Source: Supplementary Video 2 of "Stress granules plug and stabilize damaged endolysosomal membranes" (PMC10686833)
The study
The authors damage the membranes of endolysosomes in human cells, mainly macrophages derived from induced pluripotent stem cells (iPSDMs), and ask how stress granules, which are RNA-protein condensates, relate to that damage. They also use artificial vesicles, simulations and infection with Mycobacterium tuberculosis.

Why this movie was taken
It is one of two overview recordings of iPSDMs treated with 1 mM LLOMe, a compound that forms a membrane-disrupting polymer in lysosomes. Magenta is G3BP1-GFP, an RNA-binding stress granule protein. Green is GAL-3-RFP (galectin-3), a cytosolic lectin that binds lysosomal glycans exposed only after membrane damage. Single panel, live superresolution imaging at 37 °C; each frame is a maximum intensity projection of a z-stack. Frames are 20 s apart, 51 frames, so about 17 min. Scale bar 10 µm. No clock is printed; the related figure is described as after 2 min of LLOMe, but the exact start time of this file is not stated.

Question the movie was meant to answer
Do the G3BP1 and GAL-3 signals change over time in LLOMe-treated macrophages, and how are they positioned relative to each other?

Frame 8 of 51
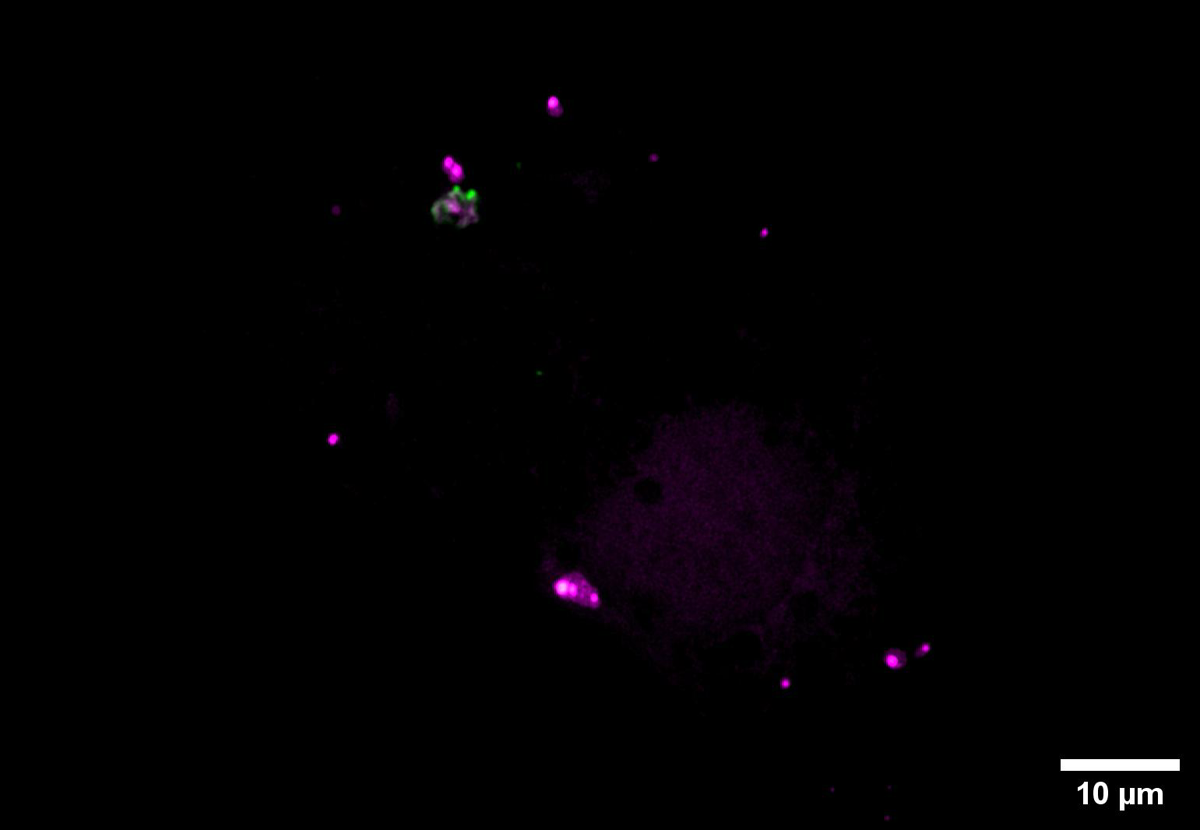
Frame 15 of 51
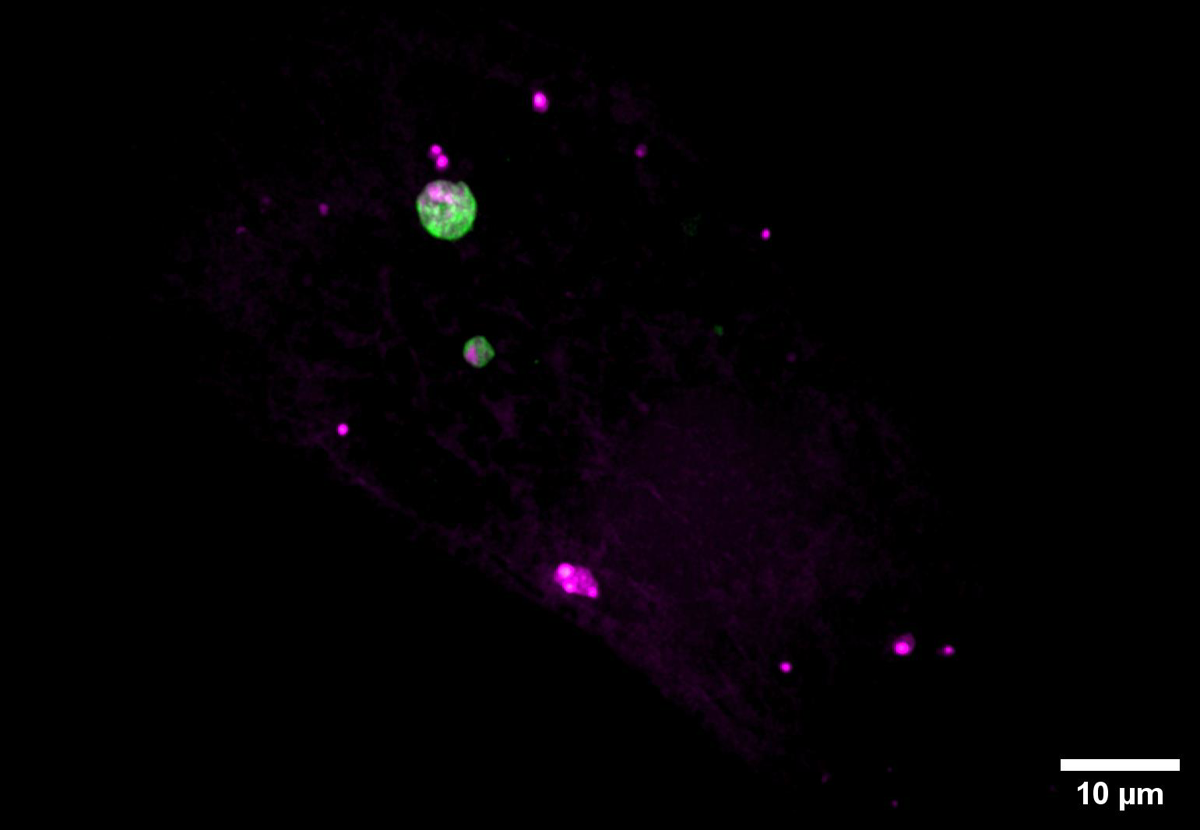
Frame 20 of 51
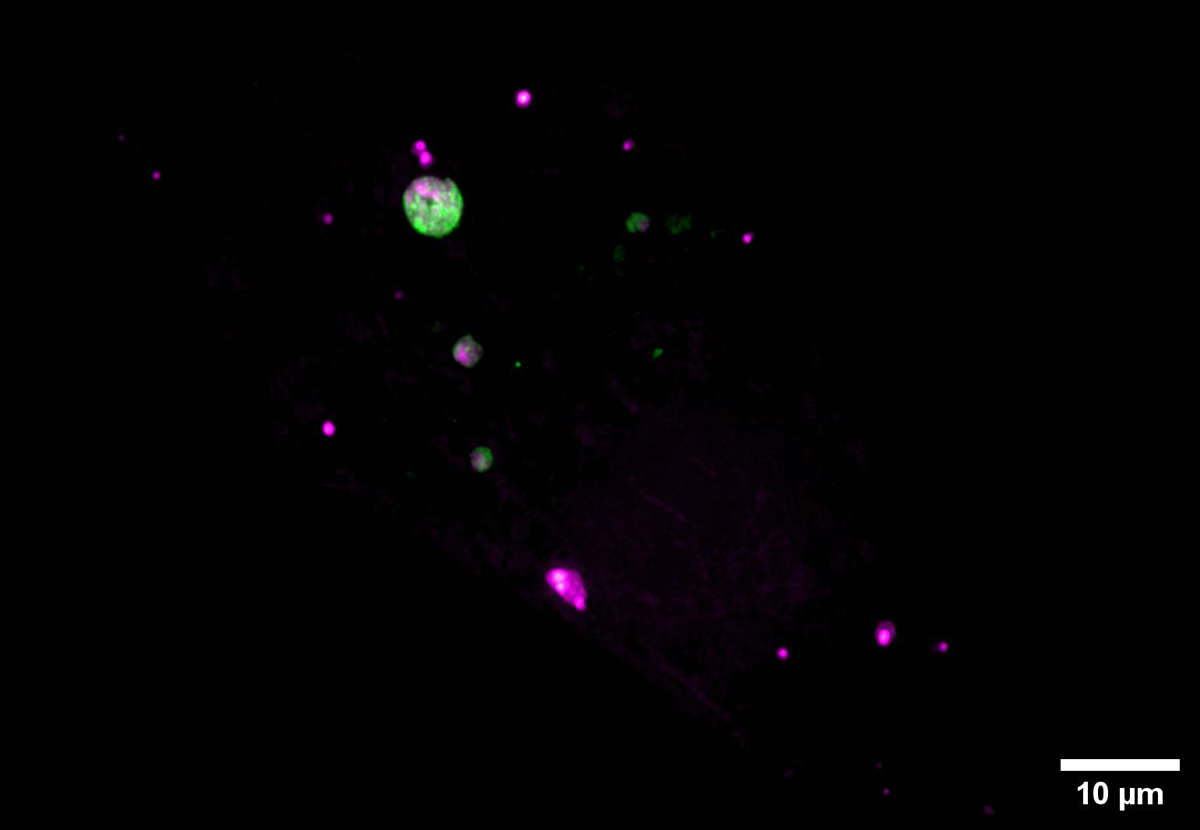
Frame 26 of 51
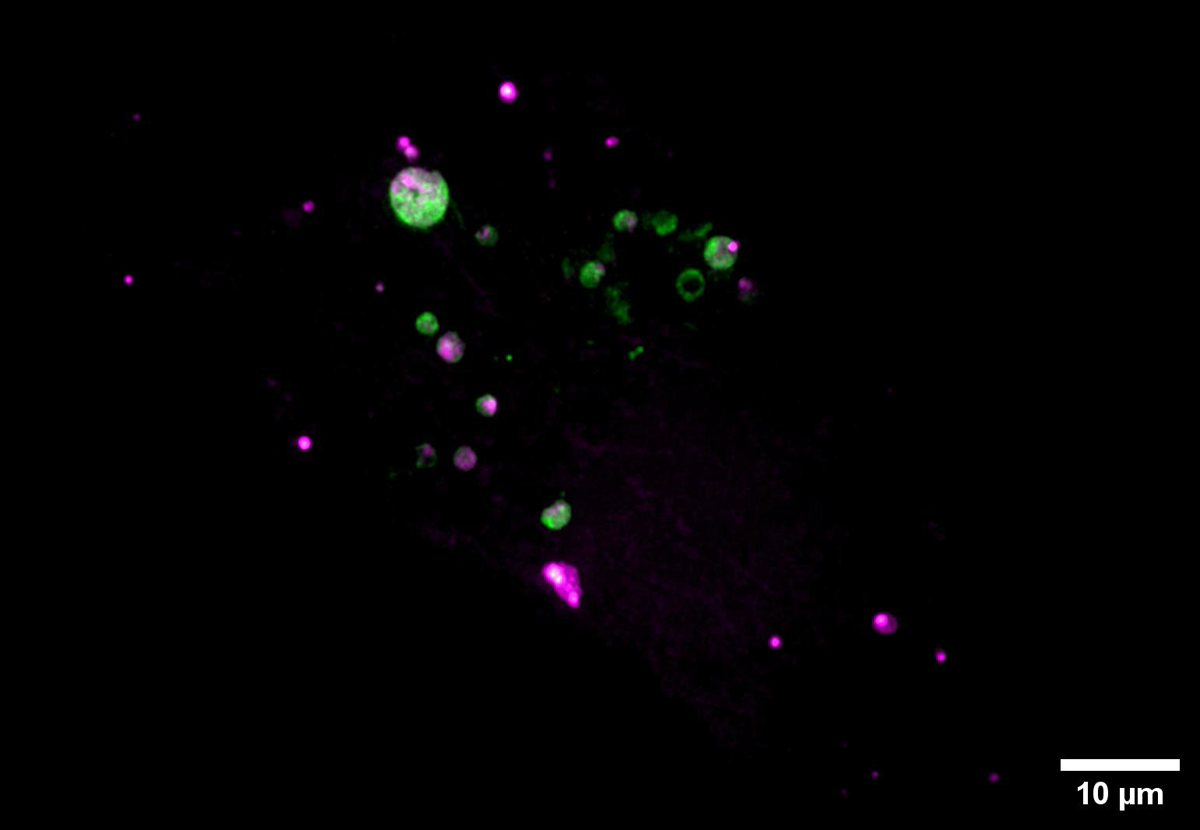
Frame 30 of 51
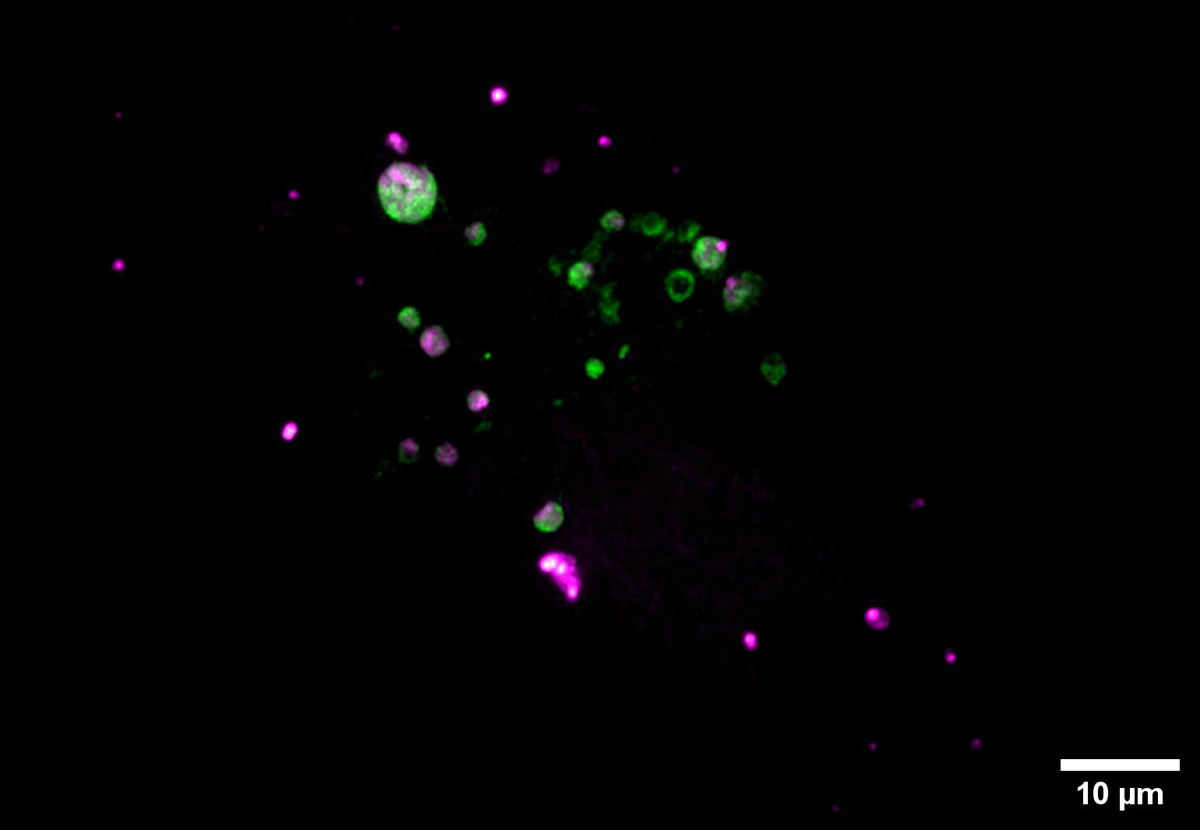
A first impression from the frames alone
G3BP1 fills the organelle profile as a mottled network rather than sitting outside it as a bump. Seen: new G3BP1 stays inside the round GAL-3 outline and hardly protrudes. In the large organelle it ends as bright curved strands and patches with dark gaps (frames 41-49). In the other it grows from a compact spot to about half the profile with little change in diameter (frames 34-51). Inference: G3BP1 may enter the lumen through the breach and condense on the contents, or spread as a thin wetting layer on the outer face. A condensate confined to the outside of a small hole would not obviously give this pattern. Projection cannot separate lumen from overlying surface.

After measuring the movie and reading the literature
Stress granule protein fills some burst lysosomes
In this macrophage, the stress-granule protein G3BP1 spreads as a stable mottled mass through the outline of both large burst lysosomes and of about half of all burst lysosomes, and the paper itself already shows, including by electron microscopy, that most of this protein lies inside.

What cannot be tested comes first: these files hold only projections of the two organelles, so whether their G3BP1 is inside or on the surface is inferred.

What is seen: in 2 of 2 large endolysosomes, G3BP1 does not sit outside as a bead but occupies the round profile marked by galectin-3. In the one near the upper margin its mean rises from 78 to 128 display units between frames 11 and 50 at a nearly constant 5.1-5.4 µm diameter. In the second, a polarised patch grows until the area above half of the local maximum goes from 14% to 38% of the profile. The mottling is real structure, with texture correlation 0.8-0.9 over two minutes against 0.14 for a rotated null.

Two details change. The first organelle's strand and gap are present by frames 9-13, not formed at 41-49. Its late magenta look owes much to galectin-3 falling more than twofold between frames 32 and 38 while G3BP1 barely changes.

Filling is not general. At frame 49, 15 of 24 galectin-3-positive objects are filled, about 11 of 20 after removing likely granules, and 8 have almost no G3BP1. In Video 1 at frame 50, 18 of 42 are filled and 18 partial.

Is the protein inside? Video 8 goes further because it is one 150 nm section. One dark vacuole goes from 1.6 to 64 units of G3BP1 in about four seconds and then to 110, with similar strands, while an intact neighbour stays dark. Against this, the section may have moved at rupture, and a second organelle there gains galectin-3 without G3BP1. A breach that admits galectin-3 is therefore not enough.

The paper settles the general question. It states that granules lie in the lumen or with intraluminal vesicles, shows G3BP1 strands within a LAMP1 ring, shows filled bodies in single sections of fixed cells, and by correlative electron microscopy places about 80% of G3BP1 inside. That was on recovered lysosomes, not these. Videos 3 and 4 are arrowed zooms of these two organelles. In the review file the authors propose that extensive damage lets phase separation clog the whole lysosome.

Luminal accumulation is the best explanation for these two (about 75%), probably with some wetting at the hole; an outer film alone is about 15%. Condensate, engulfed plug or binding to LLOMe polymer remain untested. A later study, citing granules at a distance from damaged lysosomes, questions the plug role. The observation is sound but already in the source paper, hence the low interest.

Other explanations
1. Thin wetting layer on the outer face, lumen empty. For: projections of A and B cannot exclude it; G3BP1 patches at organelle edges in ED Fig. 1a. Against: single-section fill in Video 8, Fig. 1j, CLEM. About 15% as the main cause in A and B; some wetting at the hole is likely anyway. 
2. Plug engulfed or carried in on intraluminal vesicles. For: ED Fig. 2i-k and the authors' rebuttal. Against: the Video 8 interior jumps within about 2 s, fast for budding alone (inference from 1 event). A route to the lumen, so included in the 75%; may contribute. 
3. Passive refilling by cytosol with dispersed G3BP1. For: fast entry. Against: stable texture over 2 min, signal well above the surround, and GAL-3 entry without G3BP1 in other organelles. Probably only a first step. 
4. Overlap, crosstalk, focus or display artefact. Against: stable texture, hollow-ring control, GAL-3 and G3BP1 moving apart in A, GAL-3-bright objects with G3BP1 of 4-7. For: a focus shift cannot be excluded in Video 8. About 5-10%.

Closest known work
PMC10686833 (source, opened): same cells, same organelles; luminal G3BP1 reported. Left over: only the unplotted detail that A's strand pattern is fixed early and that GAL-3 falls while G3BP1 holds; one organelle. 
PMC11649789 (Calcium signaling from damaged lysosomes induces cytoprotective stress granules, opened): LLOMe-induced stress granules in other cells; cites Jia et al. 2022 for granules at a distance from damaged lysosomes and questions the plug role; a contrast, not a duplicate. The Jia statement that G3BP1 was 'not sequestered within the lumen' was seen only as quoted by a referee; the paper was not found. 
PMC12871838 (cryo-ET of LLOMe amyloid in lysosomes; opening of abstract only): a possible luminal scaffold. 
PMC11187966 and PMC9965763 (condensate engulfment by vesicles; abstracts only): physics of the engulfment rival.

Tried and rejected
First segmentation lost organelle A through a wrong seed; redone in a check. Core/rim ratio as a lumen test rejected (GAL-3 exceeds the simulated shell too). 'Strands appear late' rejected. General claim 'burst lysosomes fill' rejected by the census. Census is threshold-based on display values, counts some granules, and was not checked object by object in Video 1. A check failed because the folder was not yet open; repeated in a check.

